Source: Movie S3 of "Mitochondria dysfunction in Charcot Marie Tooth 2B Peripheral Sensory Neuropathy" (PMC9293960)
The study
CMT2B is caused by missense mutations in the GTPase Rab7. The authors study mitochondrial shape, movement and membrane potential in patient skin fibroblasts and in cells from a Rab7 V162M knock-in mouse: embryonic fibroblasts, dorsal root ganglion (DRG) sensory neurons, and hippocampal and cortical neurons.

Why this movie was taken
It is one of three movies of axonal mitochondrial trafficking, one per genotype (+/+, fl/+, fl/fl); this one is fl/fl, homozygous for the V162M allele. Cultured DRG neurons from E18 mouse embryos, 4 to 7 days in vitro, were labelled with MitoTracker Red FM (red, mitochondria) and filmed live with a 63x objective. Single panel showing a stretch of axon. The methods give one frame every 2 s for 2 min in total, which fits the 60 frames here. No clock or scale bar is visible, and the frames do not mark which end leads to the cell body. Such series were turned into kymographs to measure movement.

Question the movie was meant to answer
Do mitochondria move along the axons of these mutant sensory neurons, and if so how many, in which directions and how fast?

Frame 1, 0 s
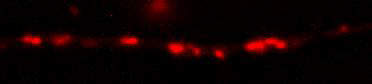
This axon of a sensory neuron depends on mitochondria spread along its length to supply ATP and buffer calcium far from the cell body. Axonal microtubules are known from other work to point their plus ends toward the tip, so kinesin-1, linked through Miro and TRAK adaptors, carries mitochondria outward and dynein brings them back. Many others stay docked, for example by syntaphilin. Rab7 mainly directs late endosomes and lysosomes, but these organelles touch mitochondria, and Rab7 GTP hydrolysis helps release those contacts (PMC7985376), which can mark fission sites. V162M Rab7 exchanges nucleotide without normal control, and more of it carries GTP (PMC5343860), although fly experiments point to partial loss of function (PMC3857549). Either way it could alter mitochondrial size, transport or both. The movie asks whether mitochondria still move when both alleles carry the mutation.

At the start, mitochondria occupy the axon unevenly: short rods and small puncta are separated by nearly empty stretches, and one longer, lumpy body could be a single mitochondrion or several lying end to end. MitoTracker uptake suggests that they hold at least some membrane potential, although their differing brightness also reflects size and focus. Two small puncta lie between the larger bodies; they may be fragments or cargo in transit. One frame cannot separate moving from docked mitochondria, and which way is outward is unknown.

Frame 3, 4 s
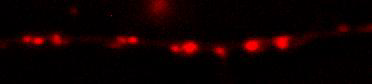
Mitochondria do move in this homozygous mutant axon, so motors can still engage at least some of them. Between 0 and 2 s, a bright mitochondrion next to the two small puncta appears to run toward the nearer one and overlap it, leaving a smaller mitochondrion behind. It then barely advances by 4 s, a jump-and-pause pattern typical of axonal mitochondria. A faint body probably travels the same way, reaching the solitary rod by 4 s, when that rod resolves into two spots. The farther punctum hardly shifts, as expected if it is docked.

The long lumpy body gives way to two rounded, well-separated mitochondria. Its linking middle piece is still present at 2 s and gone by 4 s, probably having moved onto or contracted into the far partner. This favours several mitochondria lying end to end, although fission of a single one remains possible. Without a scale or known polarity, neither speed nor outward direction can be assigned.

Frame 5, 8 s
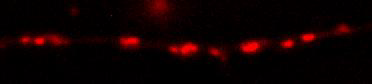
Motors are now pulling one mitochondrion out of a cluster. The far partner of the former long body splits by 6 s into two smaller mitochondria. One hardly shifts, while the other heads away from the rest of the chain, taking its larger step first and slowing by 8 s. It starts as a bent body, offset to the side, and straightens into a compact rod, as if drawn past a stationary neighbour. This supports the earlier idea that the linking piece moved onto its partner and has now passed it, although fission of a single mitochondrion could look similar.

The faint body trailing the solitary rod closes up with it, continuing in the same direction. At the far end, a dim elongated body probably approaches from the opposite side and joins the outlying punctum, which looks brighter at 8 s. Traffic may therefore run both ways, consistent with kinesin and dynein both working, but these overlaps do not prove fusion. Most of the other mitochondria only shift or change shape slightly, suggesting tethering.

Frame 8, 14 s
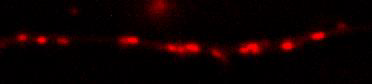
Mitochondria are now clearly moving both ways in this mutant axon, and the fastest are dim bodies that slip past bright, stationary ones. At the outlying punctum, the dim elongated body that seemed to join it by 8 s probably moves on: it stretches toward the departing rod at 10 s, trails beyond it at 12 s and nears the next mitochondrion by 14 s, which then brightens. This argues for passing rather than fusion. At the opposite end, another dim body probably runs the same way, overlapping a small mitochondrion at 10 s, streaming beyond the next at 12 s and leaving view.

The departing rod goes the other way, stepping once by 10 s and then pausing. A faint body also leaves the solitary rod in that direction, toward the neighbouring cluster.

Opposing runs fit kinesin and dynein both working, though polarity is unknown. Dim cargo may be smaller, less polarised or motion-blurred. Most bright mitochondria stay put, probably docked.

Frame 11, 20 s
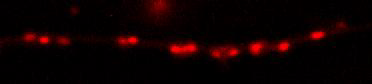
Two neighbouring mitochondria near the middle of the axon come apart as motors work on them separately. At 14 s they touch; the smaller one breaks clear by 16 s, almost pauses, then steps again by 20 s toward the small mitochondrion with the dim tail. Its brighter partner creeps the opposite way. Uneven steps suggest a motor pulling against intermittent tethering. Because the pair already looked double-lobed, this could be two adjacent organelles parting or the end of a fission; the frames cannot tell which.

At the opposite end from the outlying punctum, the outermost bright mitochondrion advances more smoothly toward its neighbour, which barely moves. Slow creep like this could be weak motor drive or movement of the axon itself, but the unequal shifts argue against simple stage drift. The neighbouring cluster draws together into one compact body, probably by overlap, since fusion needs proof of shared contents.

The departing rod and outlying punctum hold position, so its earlier step was followed by a lasting pause.

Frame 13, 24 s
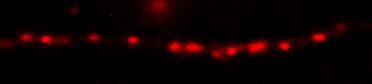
Motors are now pulling a dim mitochondrion off the solitary rod in an accelerating run. It is still overlapping its bright partner at 20 s, edges clear by 22 s, then covers more than twice that distance by 24 s, heading away from the outlying punctum toward the group at the opposite end. The partner stays where it was, so this is selective transport, not axon drift. The short first step probably reflects a late start or resistance from a tether or opposing motor. The two were probably separate organelles lying together, since the rod had already resolved into two spots.

The compact neighbouring cluster loosens into two bodies again, favouring overlap over fusion. The brighter member of the parted pair lengthens, and by 24 s a faint bridge reaches back from it to its smaller partner, perhaps dim cargo passing between them. In the end group, the outermost mitochondrion stops closing on its neighbour and they separate slightly, so that creep was not a sustained run. The departing rod remains nearly still.

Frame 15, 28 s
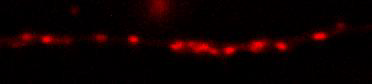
The dim mitochondrion that ran from the solitary rod has stopped and turned back: it barely moves by 26 s, then shifts about half its length toward the rod by 28 s. If this is the same organelle, it carries motors for both directions, and dominance probably passed between kinesin and dynein; the mutant axon therefore still permits reversals. At the opposite end, another dim mitochondrion enters in a quick run by 26 s, then stalls beside the outermost bright one, which hardly moves.

In the mid-axon, the larger member of the loosened cluster moves away from the solitary rod, while a small mitochondrion draws back to meet it, closing their gap by 28 s. Their blurred overlap does not show fusion. A faint streak spans this region at 26 s, and a weak lobe remains behind the larger body, probably dim cargo continuing from the earlier bridge, though the body could also be stretching or splitting. The departing rod and outlying punctum remain docked or paused.

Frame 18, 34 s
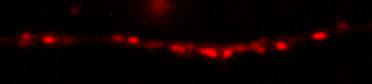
Motors sustain the reversed run: the dim mitochondrion heads back to the solitary rod in two similar steps by 32 s, then slows as it nears the rod. The reversal was therefore a real change in net motor drive rather than jitter, and the slowing may reflect crowding or docking.

Traffic also runs the opposite way. The weak lobe left behind in the mid-axon at 28 s fades as a dim body emerges from the far side of the neighbouring mitochondrion by 30 s, draws clear toward the solitary rod by 32 s and then pauses. This supports passing cargo, though that neighbour could instead have shed a piece.

Nearer the departing rod, one large body resolves into lobes. The brighter lobe edges away by 32 s, then probably runs as a streak to the next mitochondrion by 34 s, leaving two dim remnants. Separate overlapping organelles seem likelier than fission, but both fit.

The departing rod and outlying punctum stay put.

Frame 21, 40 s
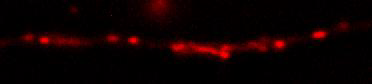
Motors appear to draw out one mid-axon mitochondrion. It first meets its neighbour at 36 s, parts again by 38 s, and by 40 s its thick body is a long, thin strand reaching toward both the neighbour and the former cluster. Pull against a tether, or by opposing motors, could thin it this way, but separate organelles sliding apart in overlap could too, so the contact does not show fusion. The earlier streak seems to have stopped as a second lobe on that neighbour by 36 s.

The dim body that had paused near the solitary rod leaves. It probably passes the rod by 36 s and the dim mitochondrion beside it by 38 s, then joins a smear trailing the end group at 40 s, its steps lengthening. Another faint body may enter that smear from the opposite direction.

The reversed mitochondrion did not dock at the solitary rod but creeps away again. The solitary rod, departing rod and outlying punctum stay put.

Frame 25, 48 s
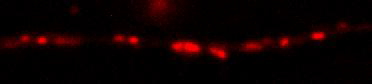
Motors or elastic recoil abruptly resolve the mid-axon strand: by 42 s it has parted, most of it gathering into a thick body at the former cluster and a small piece staying on the neighbour. The gap then persists, so this favours an organelle sliding onto its partner or a stretched one retracting. Fission is possible, but fusion at the cluster is unproven.

The neighbour's second lobe, paused since 36 s, probably runs back the way it came. It trails toward the two dim remnants as a faint streak at 44 s and has left by 46 s; one remnant is brighter and further from its partner by 48 s.

In the end group, the smear gathers into a body that advances to its bright member by 44 s and then thins. A dim body beyond the outermost mitochondrion at 48 s may be cargo that slipped through.

The reversed mitochondrion hovers, then steps toward the solitary rod by 48 s, another change in net drive. The bright mitochondrion beyond the remnants creeps toward the stationary departing rod, so this is not uniform drift.

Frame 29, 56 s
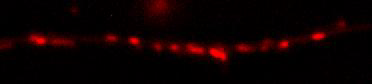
Motors, probably aided by the release of tethers, pull the crowded former cluster apart, arguing that the earlier gathering was mostly overlap rather than fusion. Its thick body shifts slightly toward the solitary rod by 50 s, then extends a dimmer arm that way by 52 s. By 54 s at least three mitochondria are visible: two small ones on the solitary-rod side, and a larger one that moves back toward the neighbour, most clearly by 56 s. A faint bridge reaches the neighbour at 52 s and that mitochondrion then brightens, so cargo probably slid onto it. Fission could still have made the smallest pieces.

The brighter remnant also stretches; a dim piece separates by 54 s and closes on the other remnant while the main body creeps the opposite way.

The reversed mitochondrion draws away from the stationary solitary rod again. In the end group, the outermost mitochondrion creeps, then accelerates into overlap with its bright neighbour. The departing rod and outlying punctum remain in place.

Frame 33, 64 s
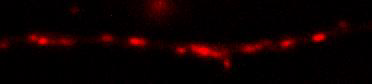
Motors are now steering a small mitochondrion off the main axon, probably into a fine side branch. The bright mid-axon neighbour develops a lobe at its far end by 58 s; that lobe turns sideways, is barely linked by 62 s and moves slightly farther by 64 s. Its path follows a faint process already visible at 56 s, although a crossing neurite is possible. Fission fits, but so does a separate organelle leaving overlap. The largest former-cluster member advances meanwhile, closing its gap with the neighbour by 60 s, so this region is both dispersing and gathering mitochondria.

The other cluster members part in opposite directions. The small mitochondrion nearest the solitary rod creeps, then runs onto it by 60 s, lengthening the rod, while the next creeps toward the neighbour. The two remnants meet by 64 s.

In the end group, the overlapped pair resolves into two again, arguing against fusion there. The departing rod and outlying punctum stay put.

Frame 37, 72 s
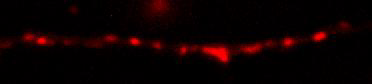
Motors drive the largest mid-axon mitochondrion toward the branch-like site, where it packs against its side lobe instead of letting it go. The link thickens by 66 s. The body's trailing end then advances steadily while the lobe's tip holds, drawing in slightly, so the whole becomes a compact wedge by 72 s. The suspected side-branch departure therefore did not continue. Recontact of a separate organelle or a never-severed link both fit, and fusion is unproven.

The solitary rod shortens by 68 s, then a small mitochondrion emerges from it at 70 s and takes a second, similar step toward the former cluster. It may be the earlier arrival, now reversed, or other cargo passing; fission is possible.

A dim mitochondrion is also drawn from the end group: it stretches by 68 s, and part runs on toward the reversed mitochondrion by 72 s while a faint piece stays behind. The two remnants separate again, arguing against fusion at their meeting. The departing rod and outlying punctum stay put.

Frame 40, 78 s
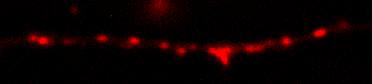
Motors carry two mitochondria past each other in opposite directions. The dim one drawn from the end group lags at first, then runs beneath the reversed mitochondrion by 76 s and reaches the solitary rod's near side by 78 s. The reversed mitochondrion creeps toward the end group, with its largest step last. This clean passing supports separate tracks or loosely packed microtubules, and shows that overlap here need not mean fusion.

At the branch-like site, the wedge grows a third arm along the main axon by 76 s. The trailing arm then shortens sharply by 78 s while the side tip holds and extends only slightly, leaving a dim piece isolated beside the nearest former-cluster member. Three arms fit mitochondria straddling a junction, with motors pulling along both paths, though stacked organelles or a crossing neurite could look alike.

The small mitochondrion that emerged from the solitary rod brakes abruptly after its two long steps: it now only creeps toward the nearest former-cluster member, each advance a fraction of the earlier ones but slightly larger than the last. Partial motor disengagement or a tether could slow it this way. The solitary rod, departing rod and outlying punctum stay essentially put, probably docked.

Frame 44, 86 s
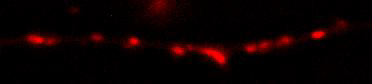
Motors, probably working against an anchor, repeatedly stretch and release the mitochondrial mass at the branch-like site. Its arm along the axon beyond the junction is gone by 80 s, while the trailing arm lengthens toward the former cluster through 82 s, snaps back by 84 s and reaches out again by 86 s. The side tip barely shifts, so that end is probably held. Elastic recoil after motor detachment fits, though a separate organelle sliding over the mass would look similar.

The small mitochondrion from the solitary rod stops at 80 s, then accelerates onto the nearest former-cluster member, overlapping it by 86 s. Its creep was therefore a slow phase within one journey rather than docking, and its motors could re-engage.

The faint end-group piece rejoins its bright neighbour by 80 s, and that neighbour then slides over the outermost mitochondrion. The reversed mitochondrion creeps the same way until 84 s, then stalls.

The remnants smear together, then resolve into two by 86 s, so overlap again fits better than fusion. The solitary rod, departing rod and outlying punctum stay put.

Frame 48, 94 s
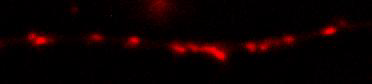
Motors restart the departing rod after about 80 s of near stillness: it creeps until 90 s, then takes two clear steps toward the outlying punctum, which holds its place. The rod was therefore in a long pause rather than permanently docked as I suggested, so the mutant axon can remobilise a stalled mitochondrion, probably by releasing an anchor or re-engaging motors.

At the branch-like site, the mitochondrial mass retracts its trailing arm by 88 s and compacts into a wedge by 92 s. It then abruptly becomes a long strand reaching the former cluster by 94 s, while its side tip barely moves. A faint extension from the cluster grows to meet it, so the strand may combine an elongating mitochondrion with separate cargo; fusion remains unproven. The slow shortening and fast lengthening suggest a sudden motor pull against a held end.

In the end group, the overlapping bodies compact by 92 s, then a small mitochondrion separates on the outer side. The reversed mitochondrion creeps that way, then steps back. The solitary rod stays put.

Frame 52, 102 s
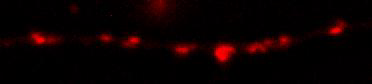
Elastic recoil or motor release snaps the long mid-axon strand back within 2 s. By 96 s most of it has gathered into a wedge at the branch-like site, and only a faint extension remains on the former cluster. Contact with the cluster was therefore transient, which argues against lasting fusion. The mass rounds up by 100 s, then puts out a short arm along the axon beyond the junction by 102 s, probably as motors pull its other side. A faint tail continues along the suspected side process, but the mass still does not leave.

The reversed mitochondrion now makes its most sustained recent approach to the stationary solitary rod, in small, fairly regular steps. The departing rod hesitates at 96 s, then closes on the outlying punctum until they touch, confirming its remobilisation.

The bright mitochondrion beyond the remnants jumps toward them by 98 s and draws partly back. In the end group, the small outer mitochondrion overlaps its neighbour again, so that separation was temporary.

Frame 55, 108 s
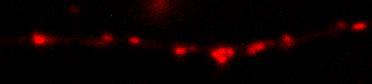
Motors carry the departing rod past the outlying punctum, so their contact was a crossing and not fusion. The rod overlaps it by 104 s, advances about as far again by 106 s, then takes its largest step to stand clear by 108 s, while the dimmer punctum barely moves and is probably anchored. After its long stall the rod now makes successive, lengthening steps that a docked neighbour does not block.

Traffic also runs the opposite way: a faint body beside the solitary rod probably leaves toward the end group, lies against the reversed mitochondrion at 106 s and trails beyond it by 108 s. If it is the cargo that arrived from the end group earlier, it too has reversed. The reversed mitochondrion's approach has almost stopped.

At the branch-like site, the mass becomes three-lobed again by 108 s, with a short arm toward the former cluster, but stays in place. The dim piece on the cluster's near side, left there as the trailing arm shortened at 78 s, also holds its position, so it is probably a separate, docked mitochondrion. The remnants draw into one elongated body, probably by overlap.

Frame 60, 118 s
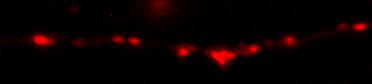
Opposing transport continues to the end of the movie. The reversed mitochondrion creeps toward the solitary rod until 112 s, almost stalls, then takes its largest step by 118 s, nearly reaching it. The dim body that slipped past it draws clear toward the end group, mainly by 114 s, then slows. The departing rod stops just beyond the outlying punctum and stays there, so its run was a short burst between pauses.

The branch-like mass is still held by its side tip, which shifts only about as much as the axon beside it. Its arm toward the remnants lengthens by 110 s, shortens, then extends again by 118 s, probably under intermittent motor pull. The remnants resolve into two by 112 s, then draw together; by 118 s one bright body remains, with dim material on both sides, so fusion or fission stays unproven.

Over two minutes, this homozygous mutant axon therefore supports bidirectional runs, reversals and remobilisation, although several bright mitochondria stay largely in place. Whether V162M alters their number or speed requires the other genotypes and kymographs; outward direction remains unknown.

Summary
Sensory axons keep mitochondria spread along their length by balancing motor transport against docking; from other work, kinesin-1 drives outward travel and dynein the return. In this homozygous V162M axon, one rod leaves its cluster by 8 s, steps again by 10 s, stalls for about 80 s, then restarts at 86-94 s and passes the outlying punctum by 108 s. Dim mitochondria slip past bright, stationary ones. One leaves the solitary rod by 22 s, reverses by 28 s and changes direction repeatedly until 118 s; another passes it the opposite way at 72-78 s. The longest run, at 30-40 s, probably takes one dim body from the former cluster past the solitary rod to the end group.

The mid-axon mitochondria mostly exchange places locally. They gather, form a strand at 40 s, separate by 56 s, and build up at a branch-like site from 64 s. There the mass stretches and recoils, reaching the former cluster at 94 s and snapping back by 96 s, while its side tip is held. Most contacts later resolve, favouring overlap over fusion. The solitary rod and outlying punctum stay put, probably docked.

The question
Partly answered. Mitochondria do move in this mutant axon, in both directions. The departing rod shows net travel (6-10 and 86-108 s); the reversed mitochondrion runs both ways (22-34 and 108-118 s); the crossing at 72-78 s shows opposing traffic directly. Besides these two, about nine brief runs of dim bodies can be followed, roughly five toward the departing rod's end and four away, though one organelle may account for more than one and 2 s sampling hides others. Fast steps cover roughly one to three body lengths per 2 s, between pauses; without a scale, absolute speed is unavailable. Unmarked polarity leaves outward and return unassigned.

In the single +/+ axon of the companion movie, dim cargo also passes bright, docked mitochondria, but the arrangement hardly changes: brightness profiles 60 s apart correlate at 0.94, against 0.60 in the fl/+ axon and 0.49 here. This mutant axon is thus the most rearranged of the three, but one axon per genotype cannot show whether V162M changes transport.

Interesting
1. Mitochondria accumulate at the branch-like site: a small punctum there holds about 6% of the axon's MitoTracker signal at 0 s, a three-armed mass about 30% at 118 s. Enrichment at axon branch points is known (PMC8440873); here it builds within two minutes. I am fairly sure of the accumulation, unsure of the branch. An axon fill, actin labelling and longer filming would test it.

2. The departing rod restarts after about 80 s of near stillness, so a stall need not mean permanent docking. In a reconstituted system, syntaphilin stalls both kinesin and dynein (PMC10011603), so its release is one candidate. The restart is clear; its cause is unknown. Imaging calcium and Rab7- or LAMP1-positive organelles beside stalled mitochondria, and depleting syntaphilin, could separate calcium arrest, organelle contact and anchoring.

3. Mitochondria repeatedly meet and part, and the long strand recoils within 2 s. At 94 s roughly a fifth of the branch-site signal leaves as the former cluster's side gains, and both return to their earlier levels by 96 s, as expected for the same material stretching or sliding out and back. Fusion may be rare here, with elastic tension opposing motors. I am moderately confident about overlap, less so about recoil. Photoactivated matrix GFP would reveal content sharing; super-resolution imaging would show whether the strand is one organelle.

